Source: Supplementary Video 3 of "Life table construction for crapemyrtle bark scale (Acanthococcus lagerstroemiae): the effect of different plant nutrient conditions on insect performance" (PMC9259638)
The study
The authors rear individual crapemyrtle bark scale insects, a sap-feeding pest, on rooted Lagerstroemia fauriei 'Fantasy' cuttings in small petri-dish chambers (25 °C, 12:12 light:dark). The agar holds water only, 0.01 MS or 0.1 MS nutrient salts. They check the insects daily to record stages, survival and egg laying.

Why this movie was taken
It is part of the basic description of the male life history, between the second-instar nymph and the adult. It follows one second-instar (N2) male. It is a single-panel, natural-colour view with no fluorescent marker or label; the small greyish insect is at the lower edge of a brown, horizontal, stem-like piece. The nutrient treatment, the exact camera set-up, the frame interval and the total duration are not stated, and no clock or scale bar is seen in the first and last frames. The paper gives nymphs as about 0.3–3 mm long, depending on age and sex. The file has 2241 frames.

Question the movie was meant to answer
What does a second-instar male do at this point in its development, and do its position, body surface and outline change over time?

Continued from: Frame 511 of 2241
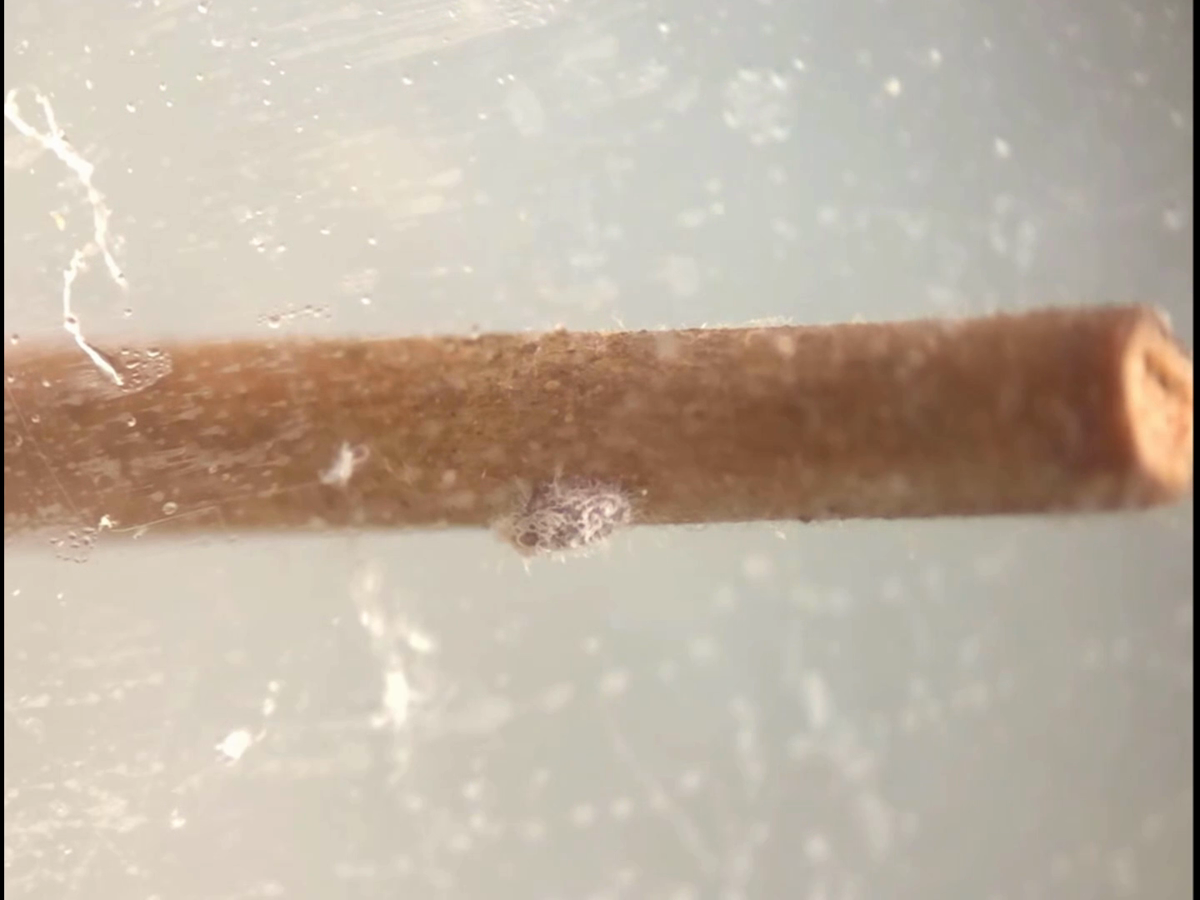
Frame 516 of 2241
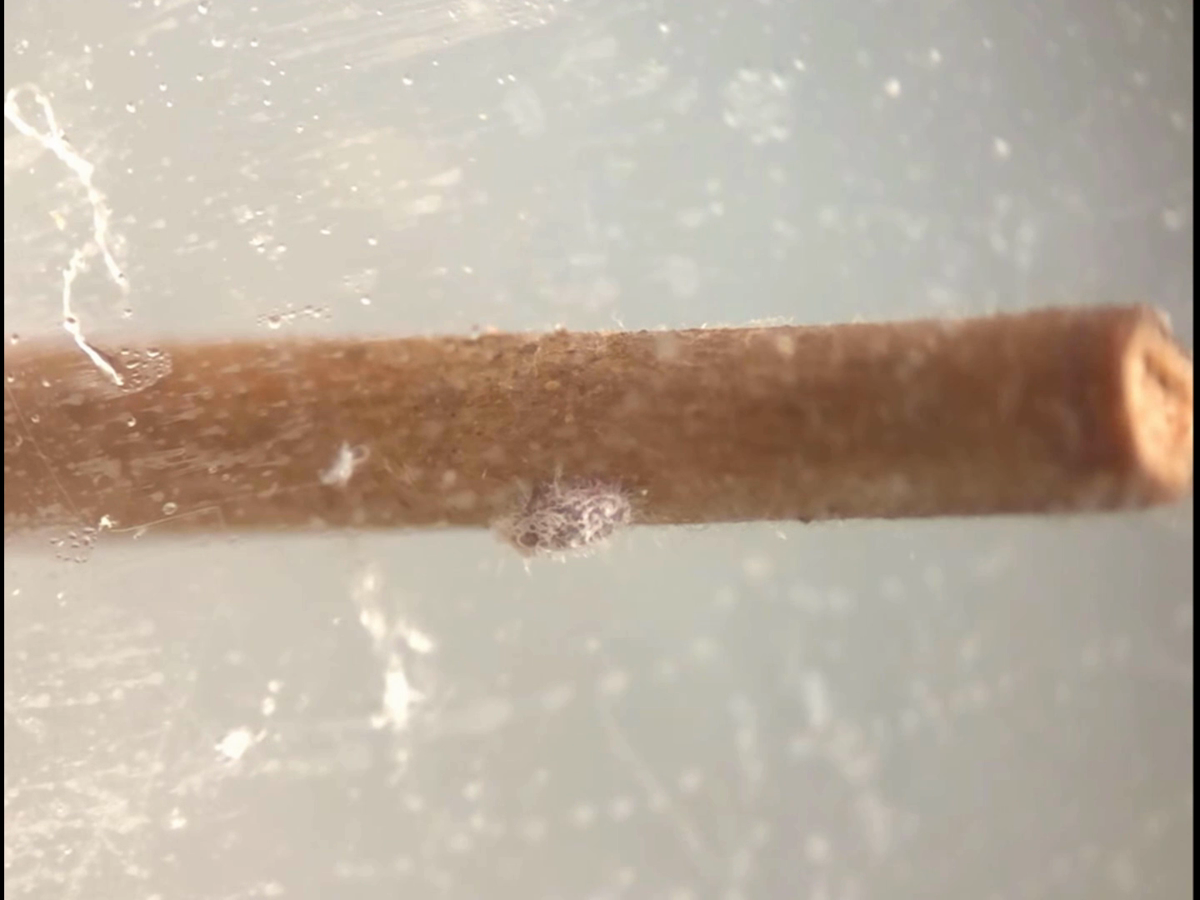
The male does not visibly move or add to his cover over this short interval. He lies at the same place and angle on the bark, with the same looped wax threads, gaps of dark cuticle and fringe along his free side. His coat differs only by a slight shift in tone that the stem and chamber share, so it does not show fresh secretion.

The probable slow thickening is therefore neither strengthened nor weakened. If his ducts are active, their output over a few frames is too small to see. His open mesh shows that the sac is still incomplete, and whether he is still feeding beneath it remains undecided.

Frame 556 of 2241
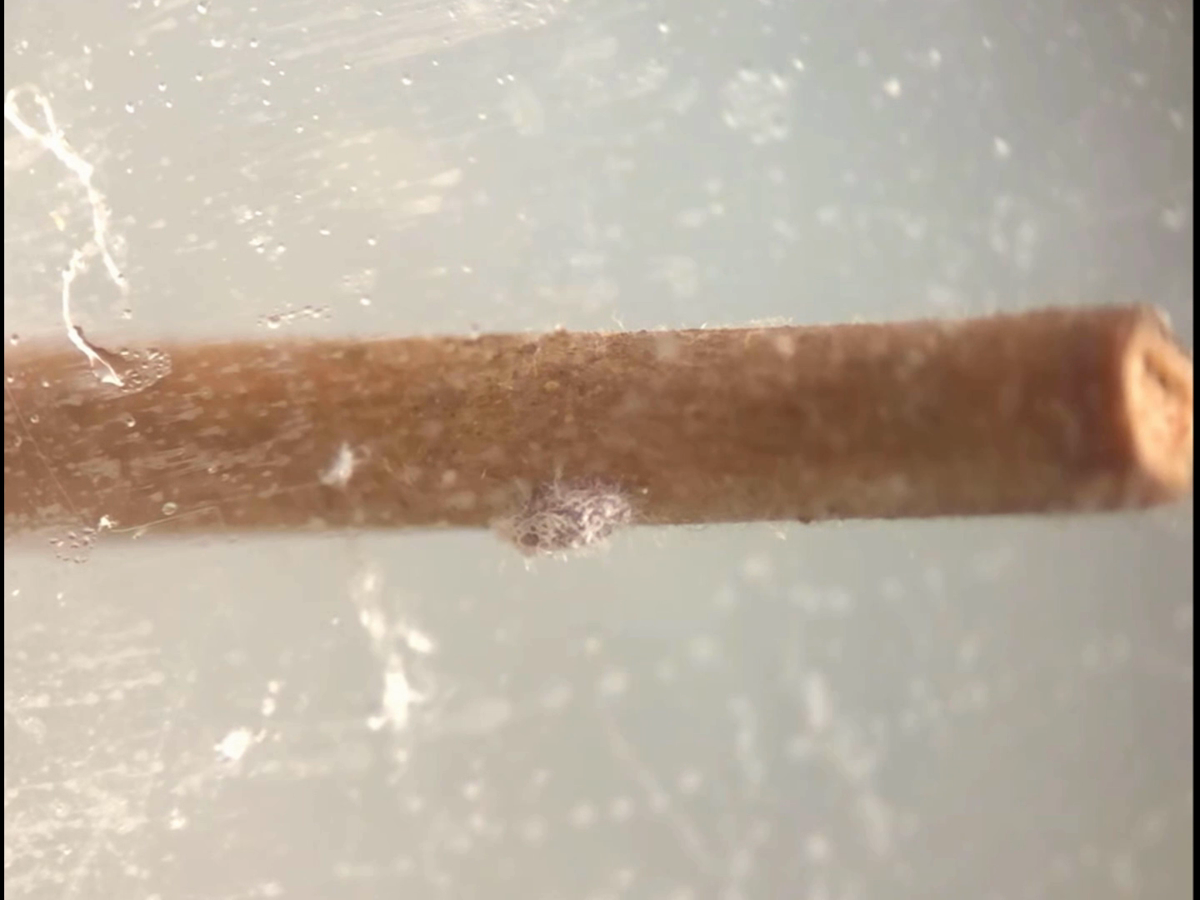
The male remains at his site with no clear addition to his cover, and is nearly still until the last few frames, when small movements begin again. He keeps his place and angle relative to the bump on the stem edge. From about frame 553 the looped threads and dark gaps on his back start to shift slightly between frames while the stem edge holds, so the small rearrangement of loops is more likely his own stirring than a change in focus. Dark cuticle still shows through the mesh, and the fringe along his free side is no longer or denser.

A quiet spell followed by renewed stirring suggests that he is active in bouts rather than continuously. Whether the bouts serve sac building, the end of feeding or something else cannot be told from so little movement, and his stylets remain out of sight.

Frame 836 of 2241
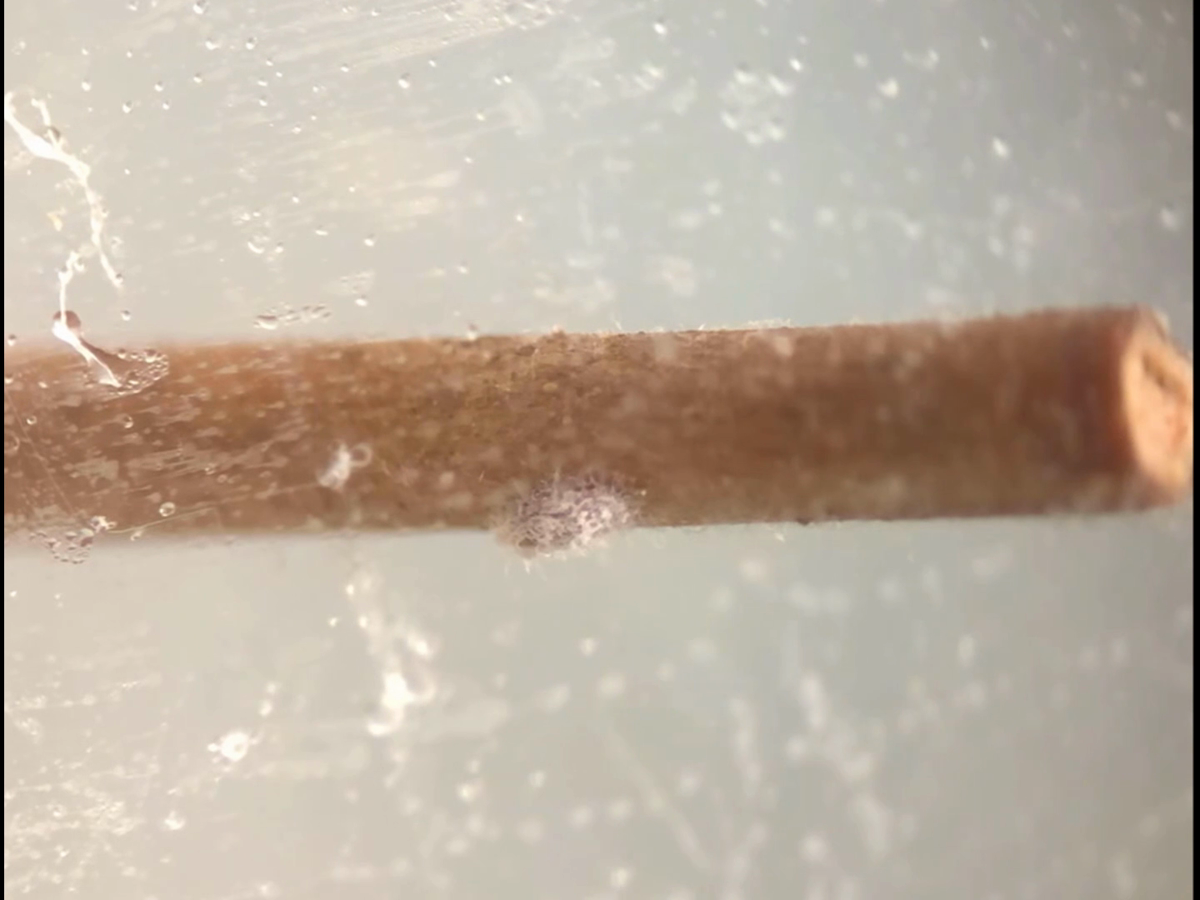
The male goes through a second bout of rocking, to about frame 670, and his felt cover becomes finer and denser without his leaving the site. During the bout the gaps on his back shift back and forth by about 2% of his body length; then he is quiet to the end of the interval. The large separate loops give way gradually to a finer mesh, with the dark gaps shrinking most along his free side and over the middle of his back. On the stem-facing side the felt also spreads along the bark toward the end farther from the cut. The nearby bark stays as sharp, so this is strong evidence of thickening, although single threads still cannot be followed.

Many wax ducts are probably each adding a little thread that tangles with the older ones, widening the cover rather than the body. As he quiets, the end farther from the cut swings very slightly outward from the bark, a small posture change or a lifting of the felt as it thickens. A dark window remains near that end, so the sac is incomplete, and the state of his stylets is hidden.

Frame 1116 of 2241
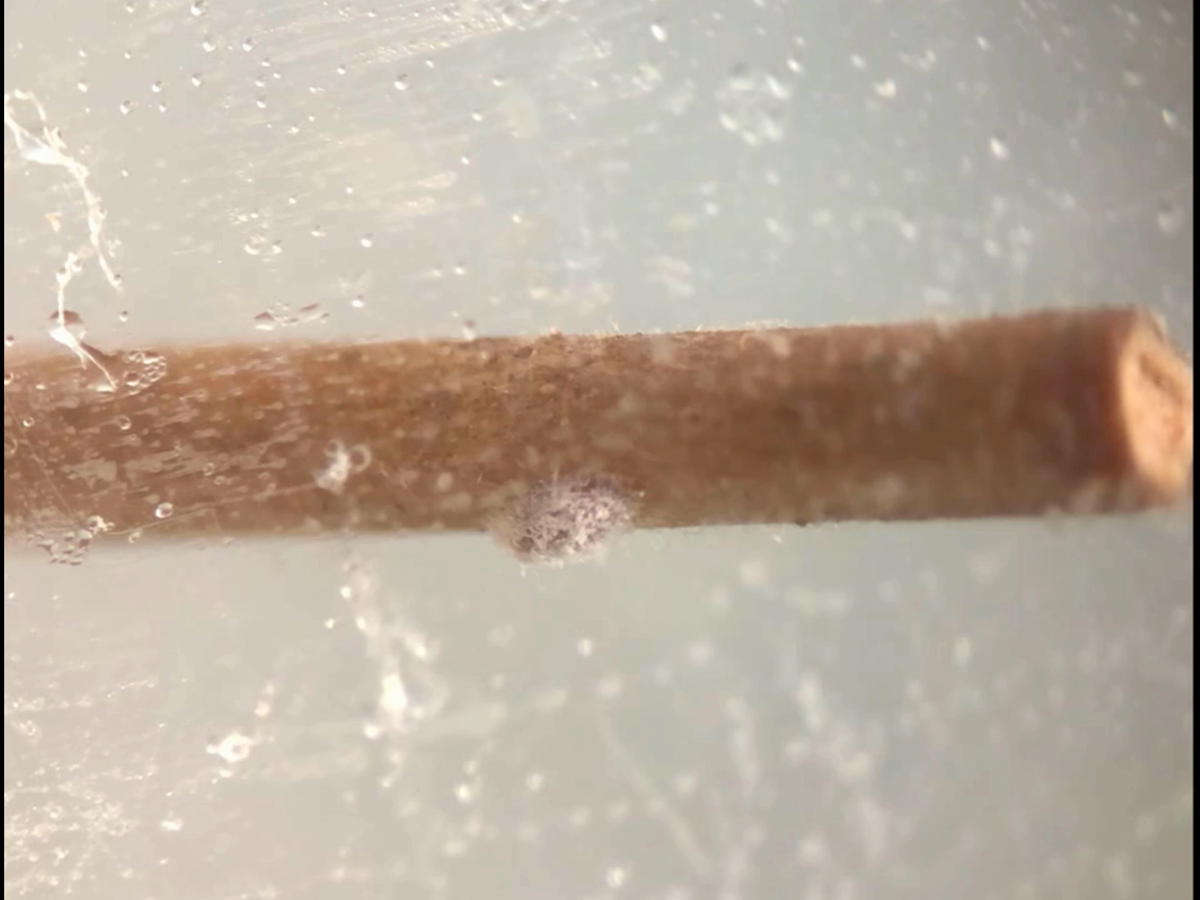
The male rocks through a third bout, from about frame 940 to 1110, while his felt keeps spreading at its edges. Over the first hundred frames he is still; then the gaps and threads jump from frame to frame, most at the end farther from the cut, while the stem holds. His site on the bark does not change, but that end, which had swung slightly outward, moves back toward the stem as the bout begins.

The felt reaches farther along the bark toward the cut end, by about 5% of his body length, and a pale halo of fine threads widens along his free side. At the end nearer the cut the loops on his back break up into a pitted felt. Elsewhere the cover does not clearly close: the dark gaps take up about the same share of his back as before, and two dark windows on the free side show up more strongly during the bout. The broader outline is therefore probably added wax, not body growth, while body movement beneath seems to open or expose the thinnest places. The sac is still incomplete, and his stylets stay hidden.

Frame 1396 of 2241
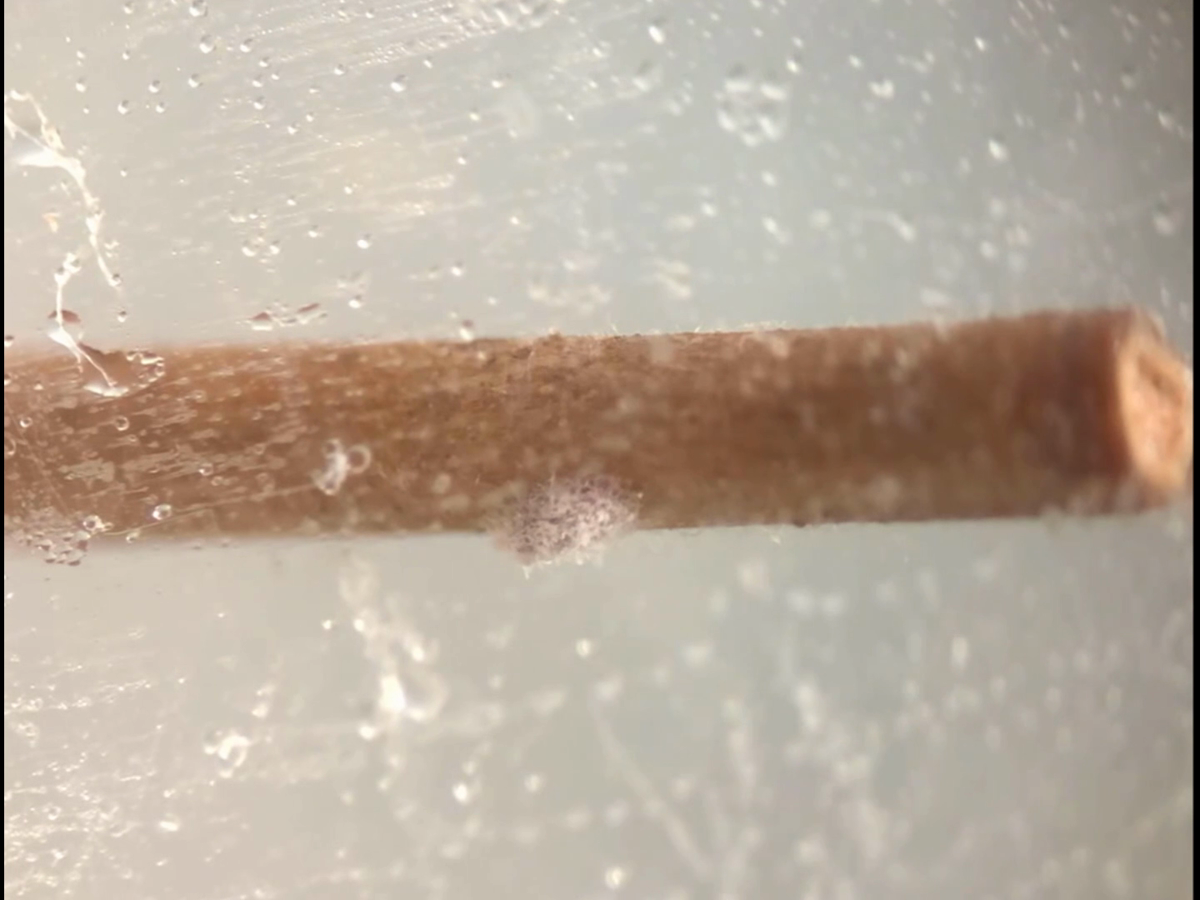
The male closes much of his felt cover in this interval, first at rest and then during a fourth bout of rocking that starts near frame 1315. The broken dark patches on his back give way to a paler, more even felt peppered with small dark pits; the gain is strongest on the free side, where the two dark windows shrink and fade. The stem hardly brightens, so exposure alone explains the change poorly. The margin creeps only slightly farther toward the cut.

This pattern would fit ducts scattered over his back, each still pushing out thread beneath the older loops, so that new wax packs the gaps and lifts the mesh. The end farther from the cut again eases outward from the bark by a few percent of his body length. In the bout the pits shift to and fro together against a steady stem, so his movements still carry the felt with them and he is alive and active beneath it. They could help pack the wax, or belong to stylet withdrawal or the approach of a molt; neither of those can be seen. The cover is thicker but not sealed.

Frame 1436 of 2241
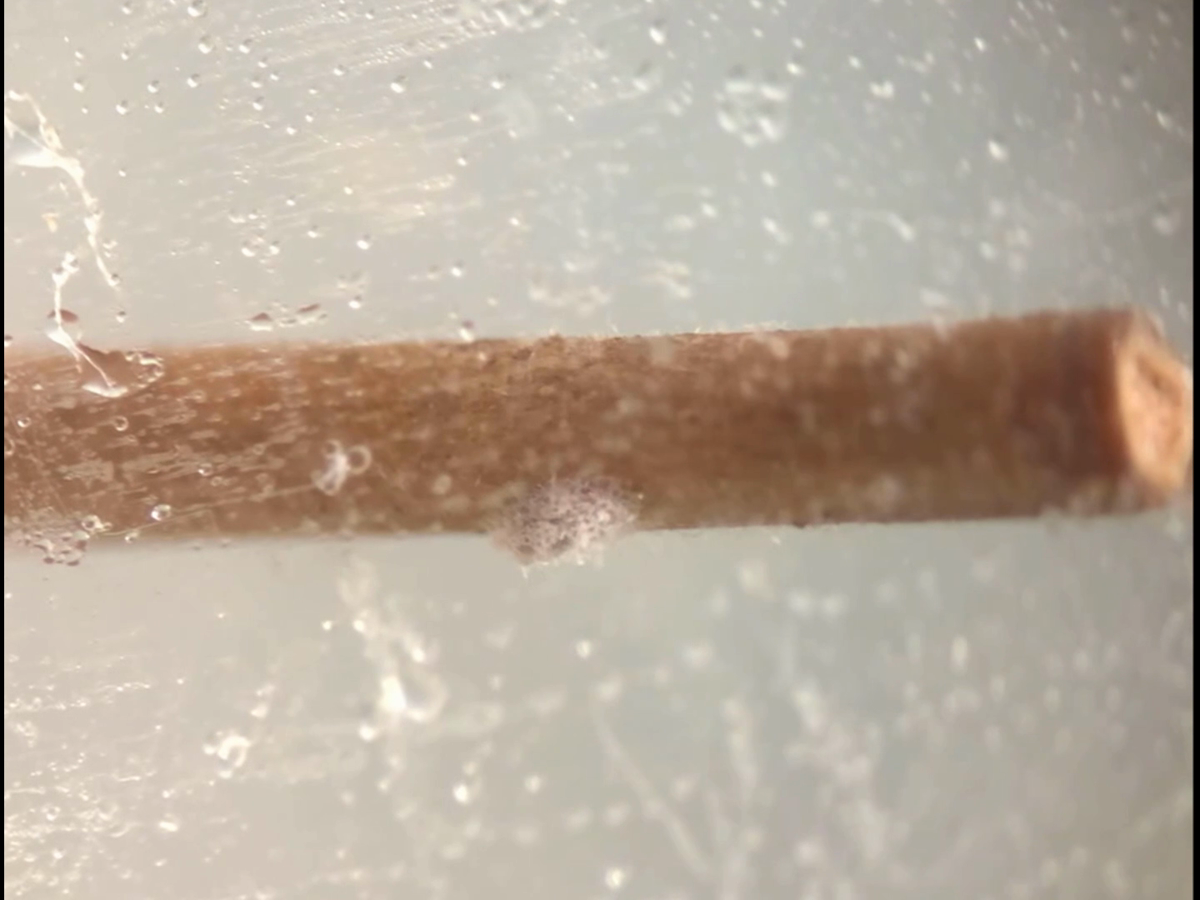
The male's rocking dies down, and his cover does not measurably change. In the first few frames the pits still jump slightly between frames; after that only weak stirring remains. His felt carries the same small dark pits across the back, its fringe reaches no farther along his free side, and he holds the same place and angle relative to the bump on the stem edge. The coat varies slightly in tone, but the stem varies with it, so this is not evidence of wax gained or lost.

The slow filling seen over longer stretches could be continuing, since thread added beneath the existing felt would hardly show over so few frames; a pause in secretion would look the same. The felt shows no bulging or tearing, so the movements under it are gentle enough to leave it whole. The remaining pits suggest that the sac is not yet fully closed, while feeding and molting stay hidden.

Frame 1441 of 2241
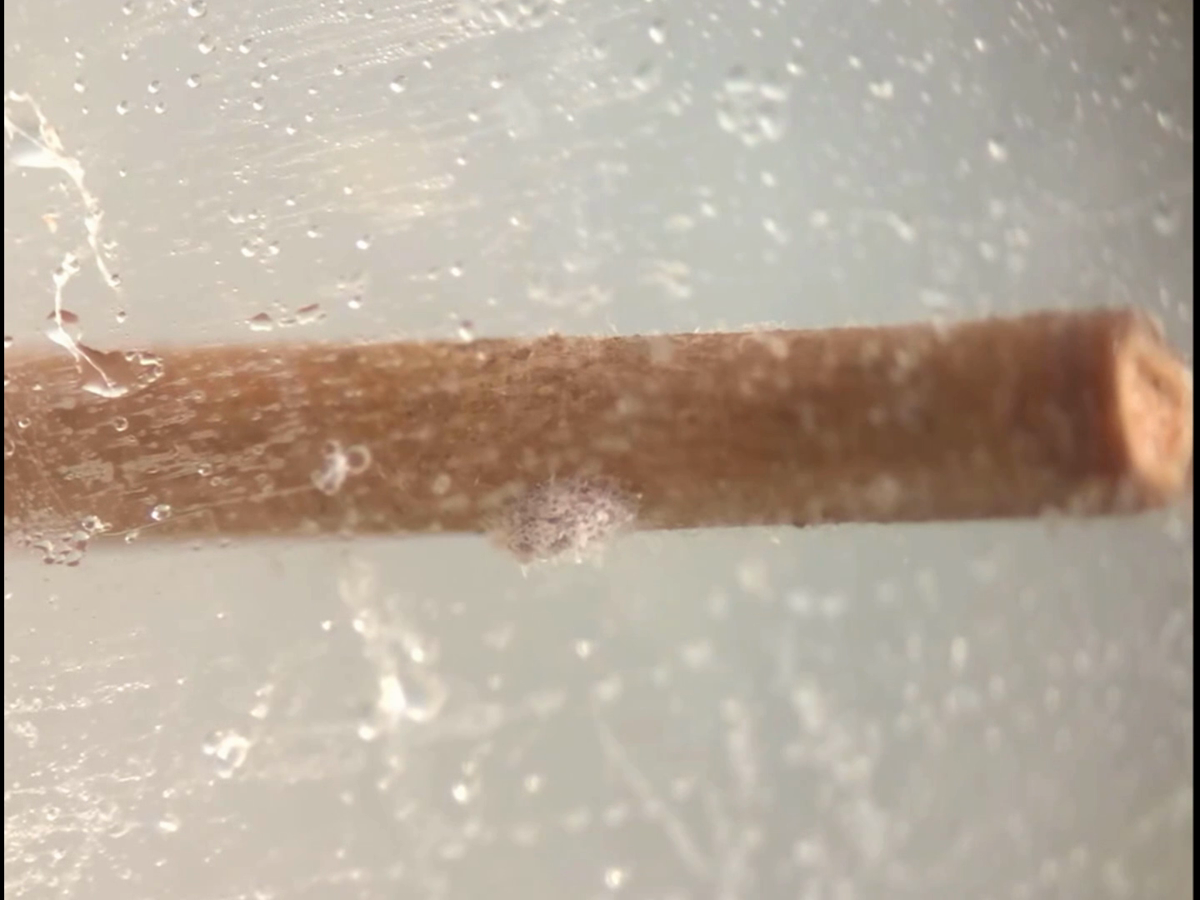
The male stays still under his felt, and his cover does not measurably change over these few frames. The same small dark pits dot his back, the same short threads project from his free side, and both ends of the felt meet the bark where they did before. The felt looks slightly smoother and more evenly lit, but the stem and chamber surface shift in tone as well, so this does not show fresh wax.

The slow filling seen across hundreds of frames is therefore neither supported nor weakened. His ducts may still be pushing thread beneath the older loops, or may have paused, and an interval this short cannot separate the two. The open pits still suggest an unfinished sac, while his body, stylets and any approaching molt remain hidden beneath it.

